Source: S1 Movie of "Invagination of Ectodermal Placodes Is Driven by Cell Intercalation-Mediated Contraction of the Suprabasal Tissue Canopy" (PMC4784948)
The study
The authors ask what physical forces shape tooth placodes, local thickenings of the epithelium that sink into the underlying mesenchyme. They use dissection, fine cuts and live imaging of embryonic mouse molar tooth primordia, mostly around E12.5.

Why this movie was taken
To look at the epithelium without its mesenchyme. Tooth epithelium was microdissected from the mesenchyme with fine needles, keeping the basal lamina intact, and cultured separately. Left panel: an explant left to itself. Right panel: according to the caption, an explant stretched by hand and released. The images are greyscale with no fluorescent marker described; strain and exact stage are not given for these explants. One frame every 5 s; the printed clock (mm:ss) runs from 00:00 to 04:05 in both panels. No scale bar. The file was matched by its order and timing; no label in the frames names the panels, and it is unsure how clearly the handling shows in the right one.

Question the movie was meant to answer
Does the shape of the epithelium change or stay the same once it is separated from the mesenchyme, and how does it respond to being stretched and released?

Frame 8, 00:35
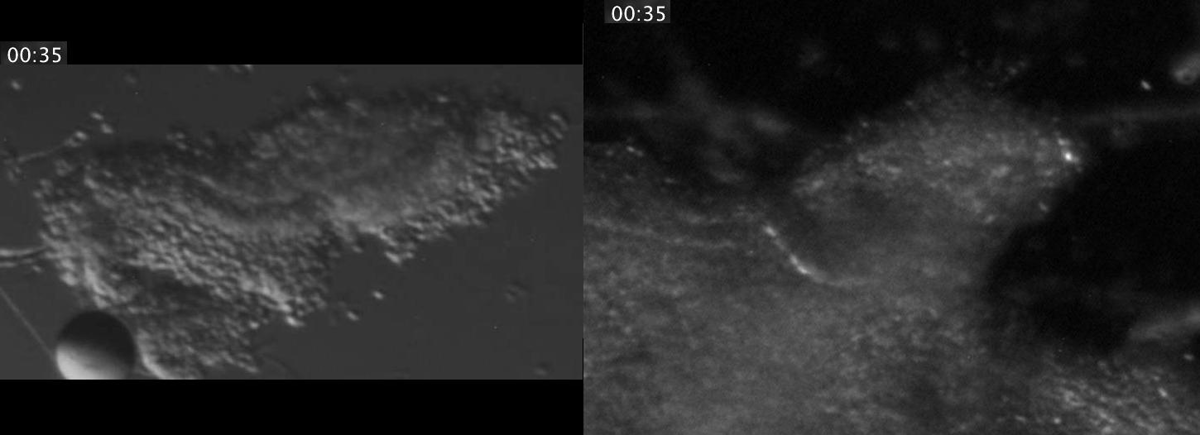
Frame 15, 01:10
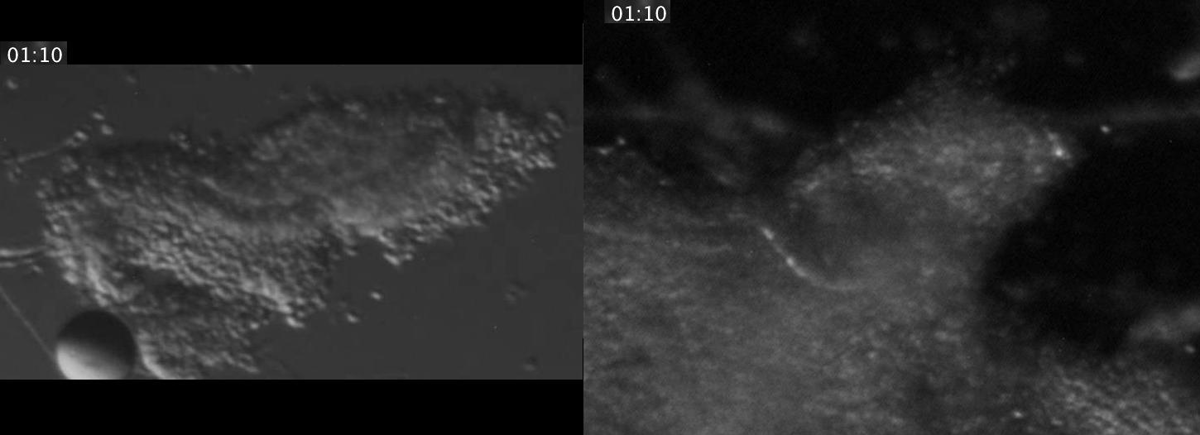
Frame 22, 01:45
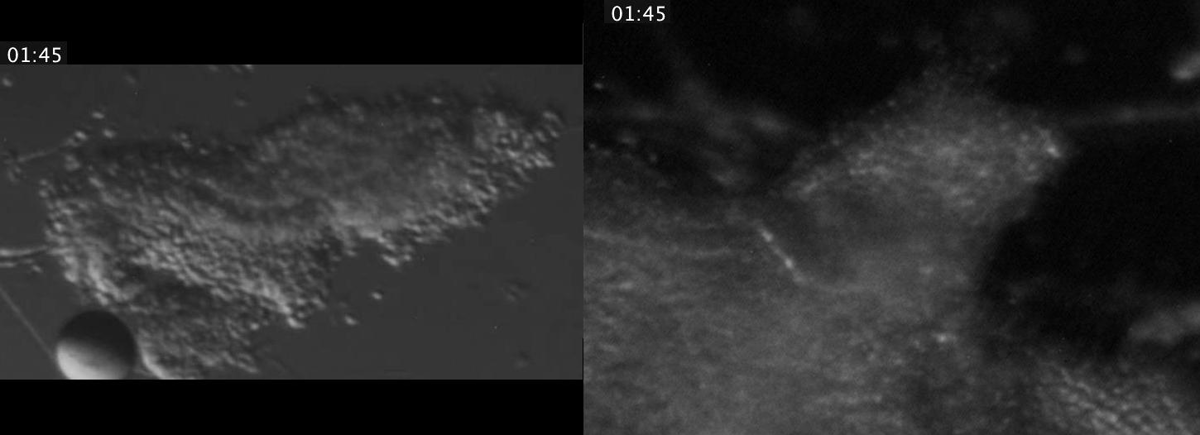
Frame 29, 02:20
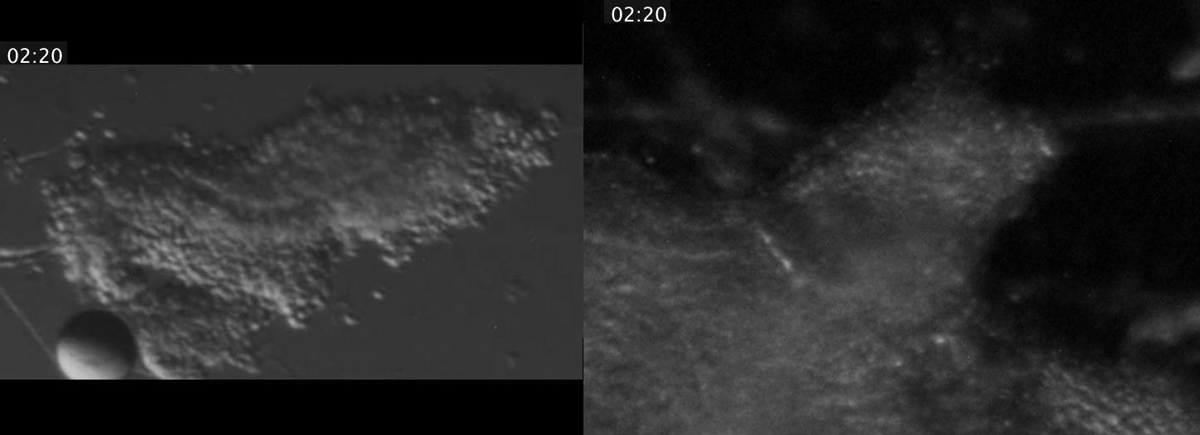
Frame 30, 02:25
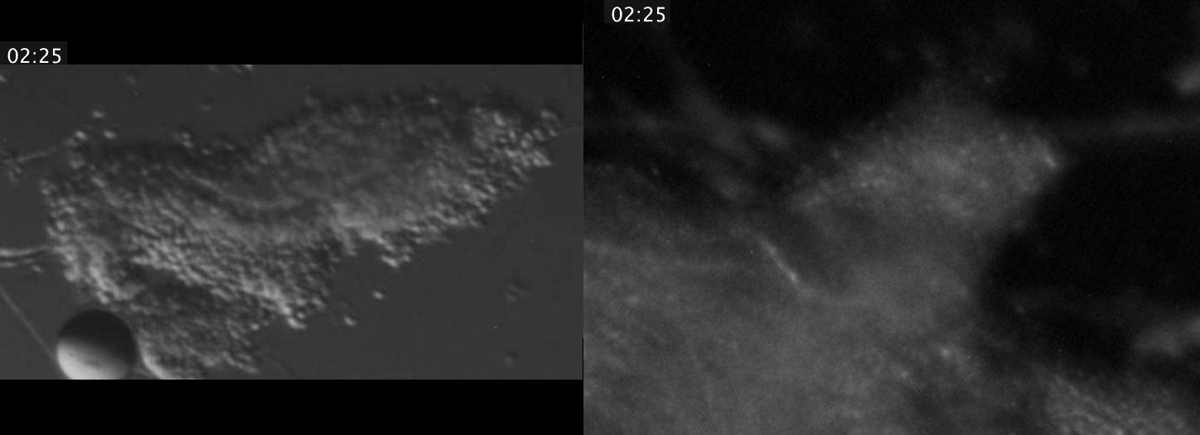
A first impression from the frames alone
The pre-handling drift looks like the late part of a recovery from an earlier, unrecorded deformation. Seen: from 00:25 to 02:20 the tip rises and draws in, its bright cluster dims, the lower curved arm of the base edge fades to a short straight line, and the notch rounds. After release at about 02:45 much of the same sequence recurs: a bright tip and hooked base edge at 02:50, then slow lifting, a dimming tip and a deepening notch by 03:40. Inference: the lobe seems to retrace one path, so the first two minutes may be the tail of a previous stretch or of dissection, not a resting baseline. If so, the tissue remembers a deformation for minutes, and the 02:20 position is not a true rest shape. Against this, the undisturbed explant also draws in at a comparable pace, so a shared response to dissection remains possible.

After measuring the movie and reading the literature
Tissue was still bending before being stretched
One piece of mouse tooth tissue was still curling when it was pulled and let go, and it then curled again along a measurably different route, so the early movement is most likely (but not proven to be) the ordinary bending after dissection or cutting that the authors already describe.

Two things cannot be tested here: what happened before 00:25, and whether any of this repeats, since only one explant is stretched, once.

Within that limit, the right-hand explant is certainly moving before anyone touches it. With the frozen end frames removed and the outside fibres as a fixed frame, the lobe bends by about 4 degrees and shortens by about 5% between 00:25 and 02:20, slowing but not stopping. Its bright tip dims by a third and the lower arm of the basal edge fades. After handling, from 02:50 to 03:40, it again rises and draws in, and tip and edge fade again, so the sequence the first reader saw recurs. The second dimming is less convincing: most of it falls in the first 10 s after the blurred frames.

The claim that the tissue retraces one path fails the reader's own test. Where the bend angles overlap, the lobe is shorter and the tip dimmer in 6 of 6 frames. A measure using only the outline agrees at three thresholds, in all 14 comparisons. The lower-right flank recedes only in the first episode. Against this, the basal edge does return to its late pre-handling form, the tip paths converge, and another choice of tip landmark brings the end of the second episode beyond the first and narrows the gap to about 4 px. So the paths differ, but how far the bend had recovered is uncertain.

A different path does not exclude an earlier, different stretch. Nothing calls for one, however. The left explant and the laterally cut slice in S2 Movie close over minutes with no stretch seen, and nasal tissue does not. The double-cut slice, shown as not flexing, also closes by 4-5%, so shortening alone is not diagnostic. The panel resembles a laterally cut slice, which is inference from appearance. The authors state that explants bend by themselves and call this panel a re-extension of "bent" epithelium. The pre-handling motion is therefore most likely the bending they report, caught late.

What remains is a caution: 02:20 is not a rest shape, and the recording ends before the second recovery does, so full elastic return cannot be judged. Fast-then-slow relaxation is known in later molar slices and cultured epithelia. A history-dependent recovery is possible but weakly supported. An explant rested 10-20 minutes, then stretched twice by known amounts, would settle it.

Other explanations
(a) Tail of an earlier stretch retracing one shared path: about 0.05. For: base-edge shape retraces; tip paths converge. Against: length and brightness disagree at equal angle in 6 of 6 overlapping frames and outline length in 14 of 14 threshold-frames; flank motion is not repeated.

(b) An earlier unrecorded stretch or handling of another size or direction: about 0.15. For: would give a different path. Against: nothing requires it. A different path does not exclude it; only raw footage could.

(c) Focus, tilt or display artefact: about 0.05 for the motion, about 0.5 as a contributor to dimming. For: most episode-2 dimming follows the blurred frames within 10 s; no dimming in S2 left; lower-right texture sharpness falls about 16% from frame 6 to 45 and bulk and fibres about 10%. Against: lobe texture sharpness barely changes (0.0353 -> 0.0346) while the tip falls by a third.

(d) General slice relaxation, not placode bending: about 0.05. For: 4-5% closure in the double-cut slice. Against: 4 deg rotation of the lobe and no closure in nasal tissue.

(e) Stage drift: rejected; fibres stay within about 2 px in each episode.

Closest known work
PMC4784948 (opened; source, nearest): same movie, self-bending and elastic return stated; differs in giving no time course. Left as new: only a measured path difference in one explant.

PMC12079774 (Piper and Green 2024; opened, passages): later molar slices recoil at once when cut and keep opening over the next hour, called viscoelastic relaxation; a cut in papilla mesenchyme, not a stretch, and slower.

PMC7029884 (rheological model 2020; opened, passages): MDCK monolayers relax in a power-law phase (about 5 s) then reach a plateau at 60 s; also discusses incomplete recovery in single cells. Cultured cells, not tooth.

PMC4760321 (opened, passages): molar placode cell rearrangement; no recoil timing in the passages read.

PMC8061695 (not opened, abstract only): review of partly irreversible tissue deformation.

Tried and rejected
Phase correlation on fibres locked onto noise and a +/-12 px search clipped; replaced by wider template matching. Whole-field flow on S2 left was corrupted by the rotating border and jumped in S1 left; replaced by local templates. S2-left angle fits were not usable. Some bulk templates between episodes were too weak (cc about 0.3) and not used. The wording that the tip paths "never meet" was dropped: they converge within the recorded frames. The impression that double-cut tissue does not close was dropped after measuring 4-5%. Eight literature searches gave no closer match.

